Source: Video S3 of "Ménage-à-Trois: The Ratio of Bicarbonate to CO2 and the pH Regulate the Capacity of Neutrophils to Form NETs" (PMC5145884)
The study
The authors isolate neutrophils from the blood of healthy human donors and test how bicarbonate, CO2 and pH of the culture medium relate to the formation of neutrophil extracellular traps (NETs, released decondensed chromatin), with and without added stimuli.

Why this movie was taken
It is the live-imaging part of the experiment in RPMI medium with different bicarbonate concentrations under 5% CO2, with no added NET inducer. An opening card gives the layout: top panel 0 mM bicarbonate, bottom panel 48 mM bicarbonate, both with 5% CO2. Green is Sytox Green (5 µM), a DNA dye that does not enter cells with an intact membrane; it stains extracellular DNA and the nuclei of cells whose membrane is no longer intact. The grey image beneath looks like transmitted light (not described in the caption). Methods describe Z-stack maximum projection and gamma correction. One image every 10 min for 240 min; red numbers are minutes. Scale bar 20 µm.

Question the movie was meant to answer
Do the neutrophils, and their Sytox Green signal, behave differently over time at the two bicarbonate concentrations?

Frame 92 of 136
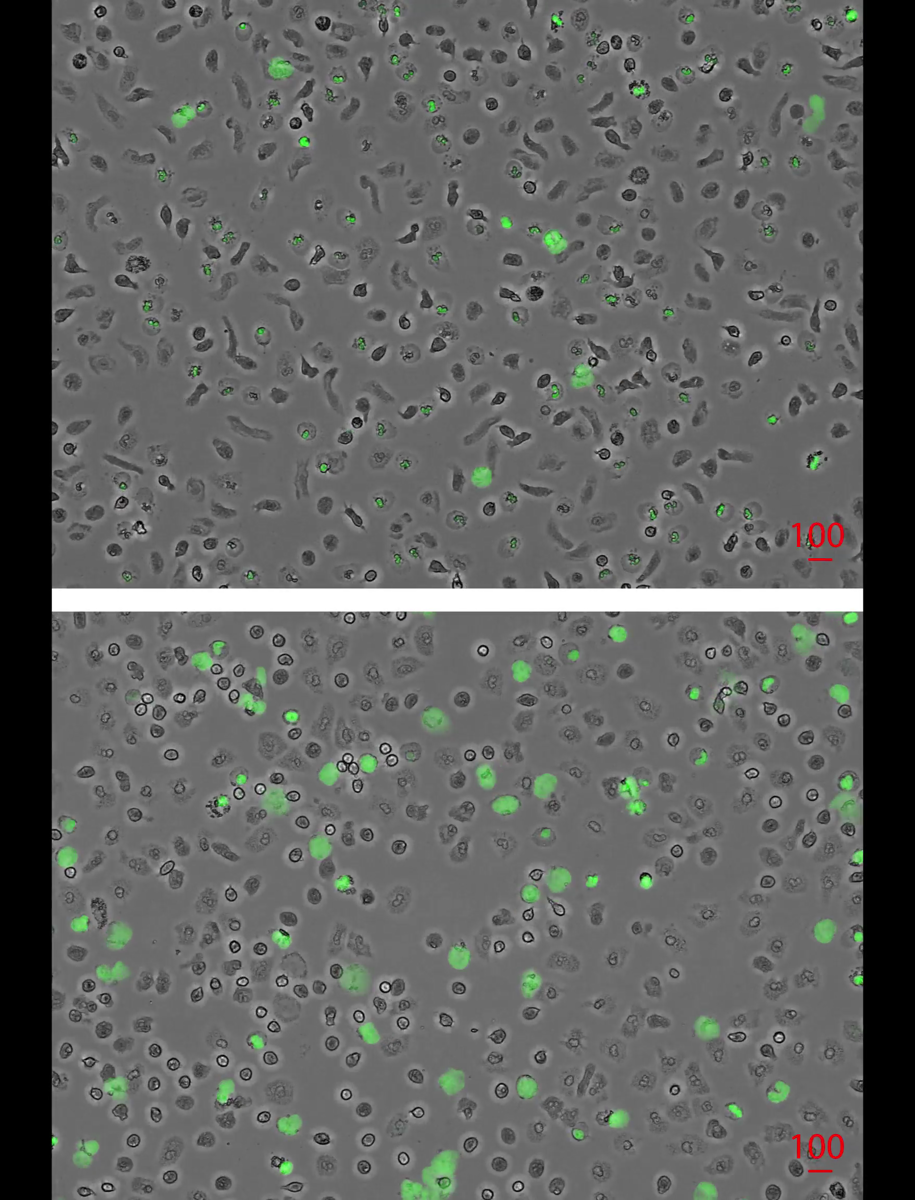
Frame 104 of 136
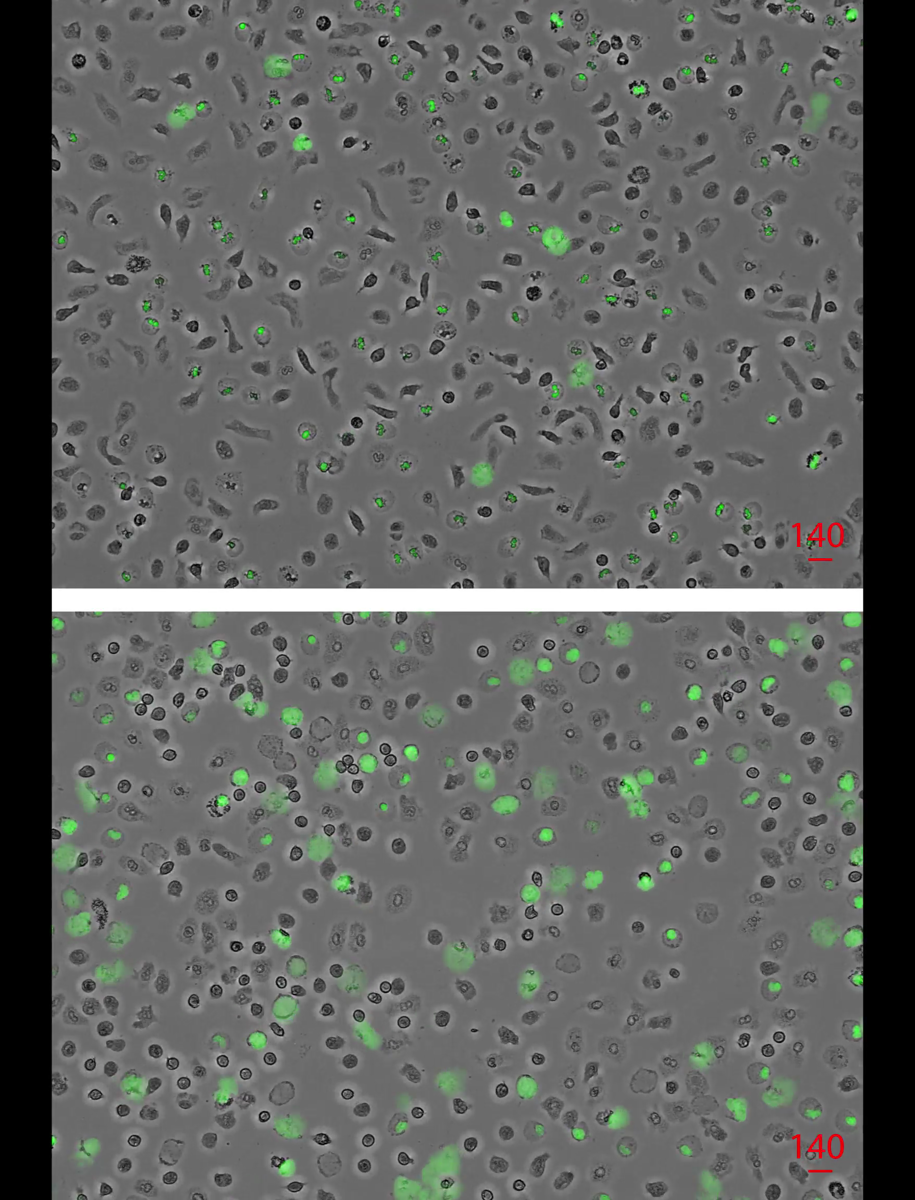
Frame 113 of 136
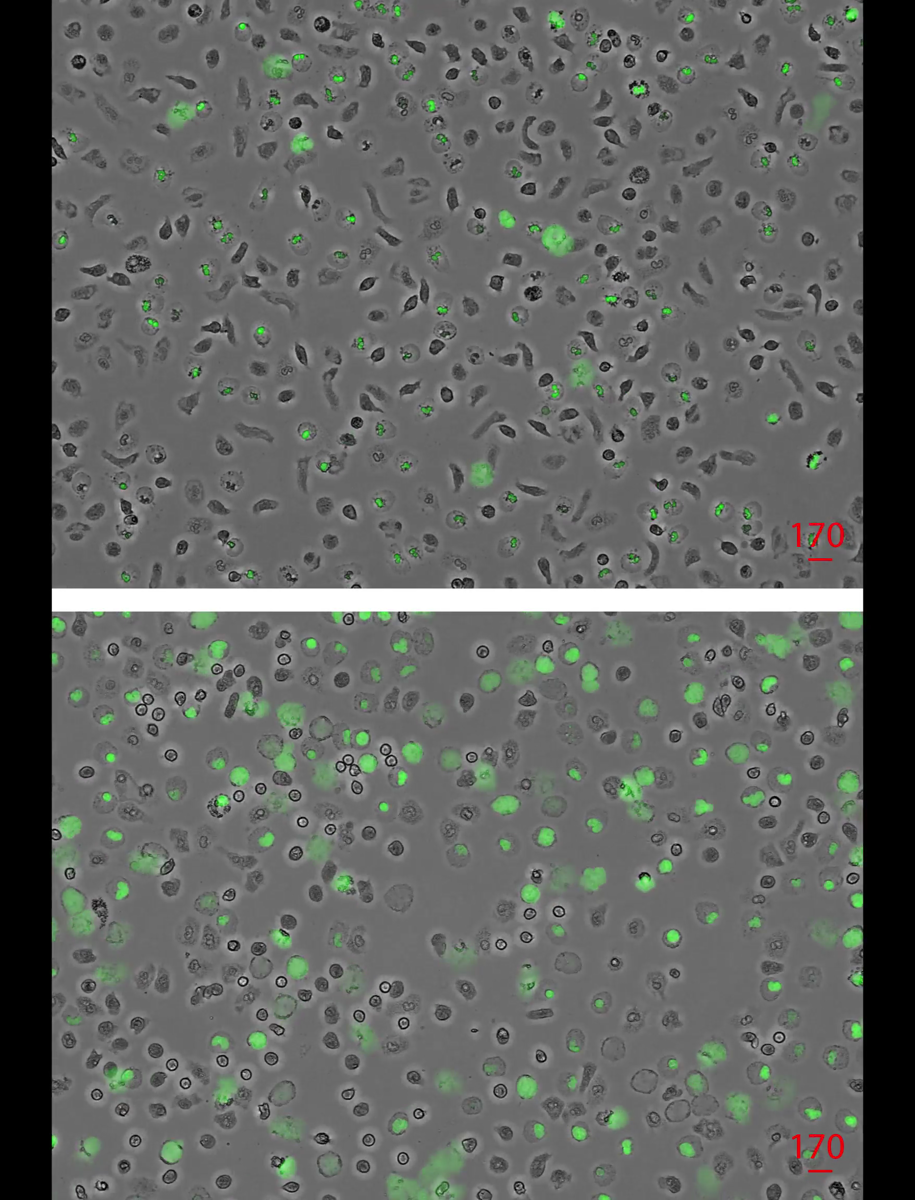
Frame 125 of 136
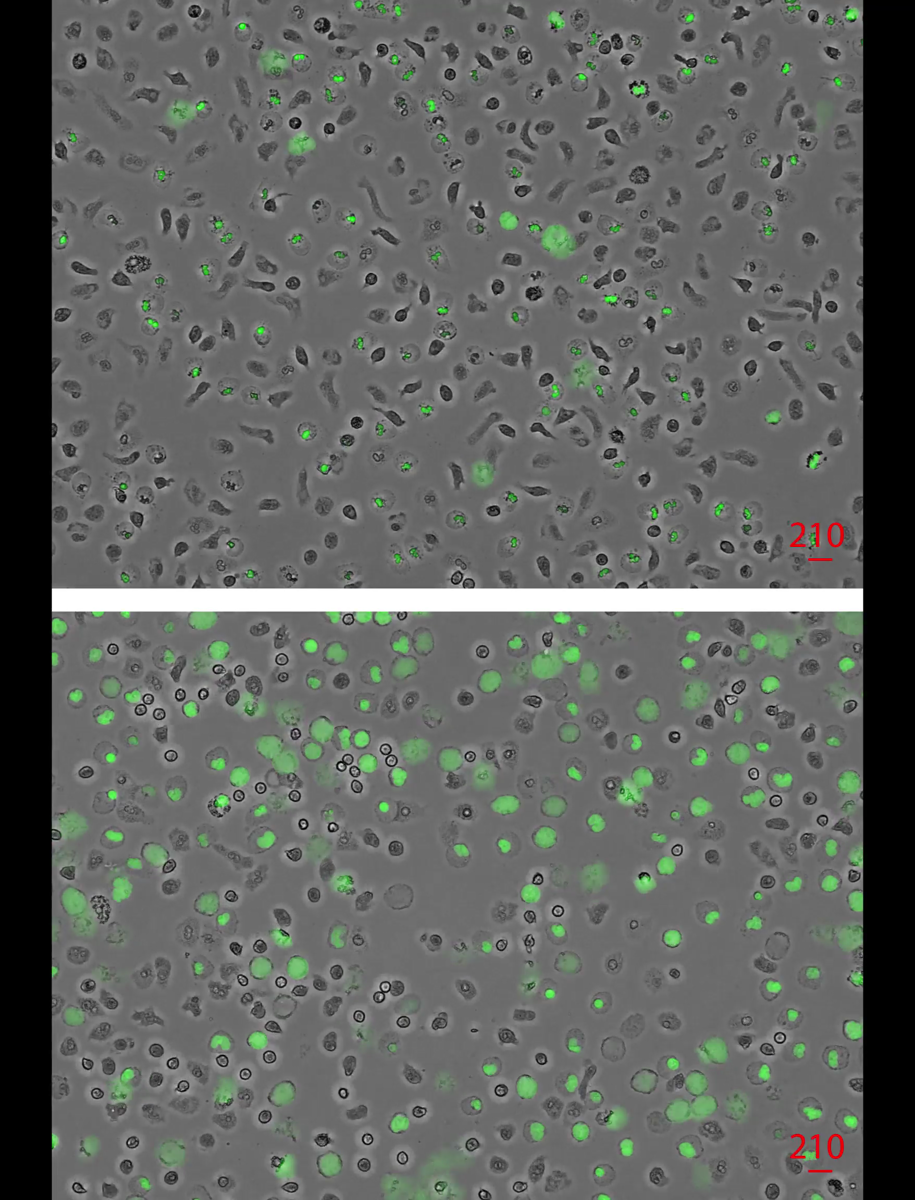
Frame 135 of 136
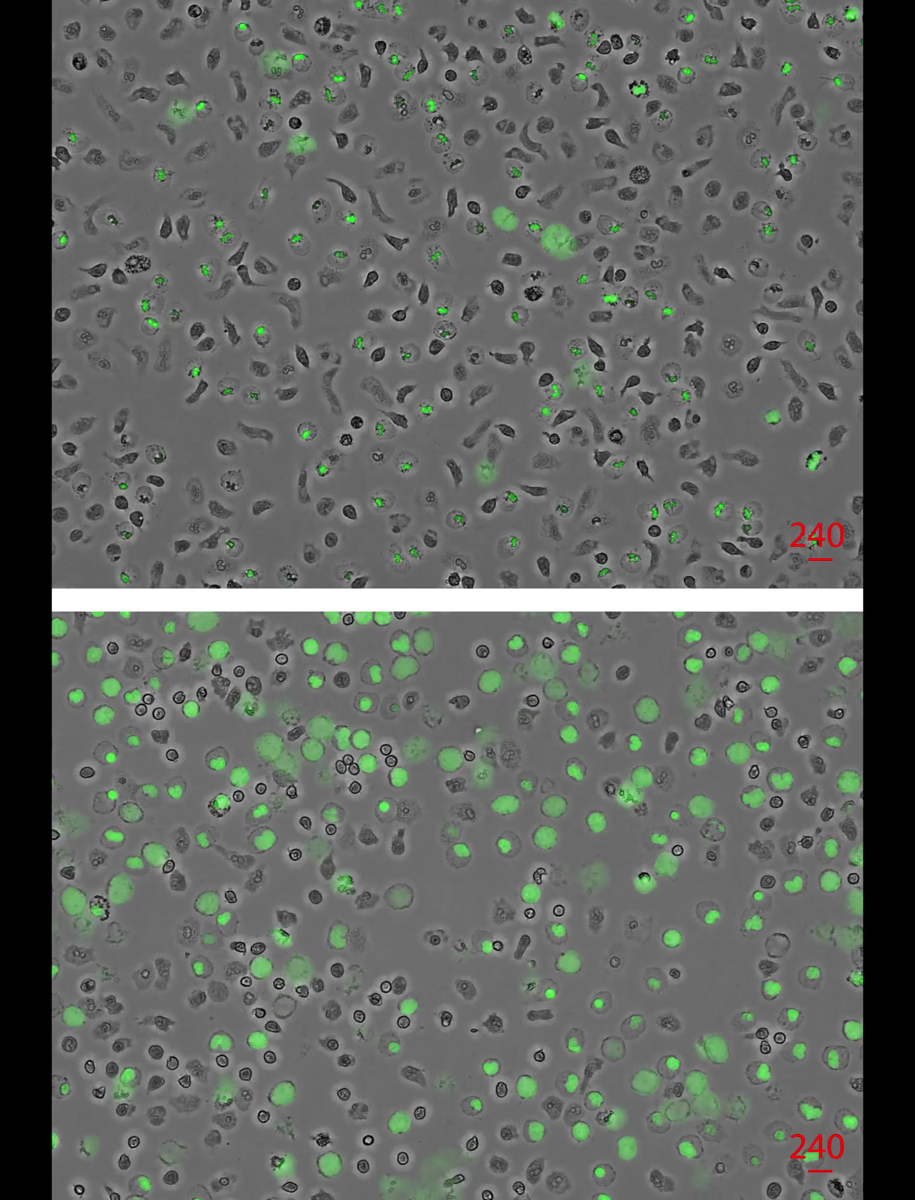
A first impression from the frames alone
Nuclear lobes vanish inside cells that still exclude Sytox Green, and membrane failure follows after a very variable delay. Seen: from about 100 min, flattened cells lose their lobed centre, become pale discs and stay dark, some for 10 to 20 min, one for at least 70 min. Most then take up dye between 120 and 240 min, and some light across nearly their whole width. Known: NETosis is described as chromatin expansion inside a sealed cell, followed by rupture. Inference: no inducer was added, so the medium alone may start this programme, and a separate step (membrane strength, cortex or calcium) may set when the cell opens. The variable delay is more unusual than the order.

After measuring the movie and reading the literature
Some neutrophils lose nuclear lobes while still sealed
In high bicarbonate without an added NET inducer, 6 of 30 sampled neutrophils became smooth, dye-free discs for 20 to 70 minutes before a DNA dye entered across their width, while in the other 24 the lobes faded only 0 to 20 minutes before the dye lit a compact nucleus.

Neutrophils making NETs are known to loosen chromatin inside a sealed cell and burst afterwards. The first reader saw this in 48 mM bicarbonate without an added inducer, with a very variable wait before Sytox entered. One limit comes first: this movie has no permeant DNA dye, so chromatin spreading in dark cells is inferred.

The wait is real. In a random sample of automatically detected dye entries, 6 of 30 cells had turned into smooth discs and stayed dye-free for 20-70 min before lighting across their width. Among 14 hand-picked discs that lit, the wait was 20-80 min, median about 40; choosing them as discs favours long waits, and five are shared with the random sample. Drift, focus and display do not explain it: neighbours keep sharp lobes and reference brightness is flat.

The first reader's meaning of lobe loss fails for most cells. In 24 of 30, lobes faded only 0-20 min before dye entry, and the dye then outlined a compact, often lobed nucleus. Contrast was lost without the DNA having spread. Much of the delay's variation comes from pooling these two appearances.

For the discs, sealed decondensation is likely. PMA makes the same discs, and in the crystal movie two cells show diffuse Hoechst before Sytox arrives. No discs were recognised at 0 mM; the detector found 2 onsets against 93, both with compact DNA.

Several measurements go against two separate routes. Four of the 24 compact cells fill their width soon after. At pH 7.8, about 8 of 14 random strips are full-width discs with waits of only 0-30 min, and random PMA strips wait about 10-40 min. In the HBSS movie, with a permeant dye, most spreading follows dye entry. A continuum is the likelier reading. Slow dye entry below the display threshold may lengthen the waits. No cause was tested.

The source paper uses this movie to show more NET release; neither the passages read nor Fig. 4, which shows this experiment, nor Fig. 8 gives order or delay. Its supplementary figures were unavailable. Neubert et al. already measured sealed expansion, the wait and its variation; Trapalyzer names the sealed cloudy stage; both orders are known for PMA and ionomycin. New is only the count of both appearances side by side in one uninduced bicarbonate well. Hoechst with Sytox at 1-min intervals would test it.

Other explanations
1. Focus or contrast change only. For the 6 discs unlikely (10%): neighbours keep crisp lobes in the same frame and later dye is full width. For the 24 others, this is close to what is seen.
2. Discs with no DNA: 5%. Most light full width without a spreading neighbour; one still dark at 240 min and some spill leave room.
3. Slow or sub-threshold Sytox entry hidden by gamma and display: 35% for a material share of the wait. Faint fills grow for 20-40 min, and the same DNA spread thinner crosses a threshold later, which biases discs to long delays. Harder to square with 40-70 min at exactly zero.
4. One continuum instead of two routes: about 70%. For it: 4 of 24 nuclear-first cells go on to fill their width; in S2 full-width discs have waits of only about 0-30 min and in S4 random strips 10-40 min, so disc appearance does not always mean a long wait. For two routes: in S3 itself the 24 and 6 barely overlap in delay (0-20 against 20-70 min).
5. Osmotic or alkaline necrosis in the nuclear-first cells: plausible (40%). No osmotic or viability control in the movie.

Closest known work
Nearest: PMC6138659 (Neubert 2018, opened). 139 live PMA-treated cells: chromatin expands inside the sealed cell (start 56 min, maximum 82, rupture 116), with onset histograms and faster rupture of smaller cells; LPS and ionophore show the same phases. Same: order, wait of tens of minutes, variation. Differs: inducer added, chromatin dye used.
PMC10285529 (Trapalyzer 2023, opened): cloudy Hoechst-positive, Sytox-negative cells, then gradual permeabilisation. Same stages, population counts.
PMC5423591 (2017, opened): PMA, nuclear swelling first; ionomycin, membrane porous first. Both orders, by stimulus.
PMC10418979 (2023, opened): lobes fuse and nucleus swells before release; fixed time points.
PMC7132277 (Thiam 2020): tried, not available. PMC5816902, PMC5767187, PMC8671464, PMC6817590: only seen in search results.
Left as new: the two appearances counted side by side (6 and 24 of 30) in one bicarbonate well without an added inducer.

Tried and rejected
Circle-and-texture disc detection: 149 clusters, many not discs; replaced by hand-picked sites and a random sample of dye onsets. Synchronous dye jump at 210 min: 5 partly-lit jumps against 1-7 in other steps, reference brightness flat, so not a plate or display event. S1 as permeant-dye confirmation: came out against. S5 top panel: same field as S1, not independent. Two of 32 events dropped (spill, timestamp). S2 and S4 random strips read by eye only, unblinded; the 41 onsets in S4 0 mM plus PMA and 6 in S2 pH 6.6 were counted but not inspected.

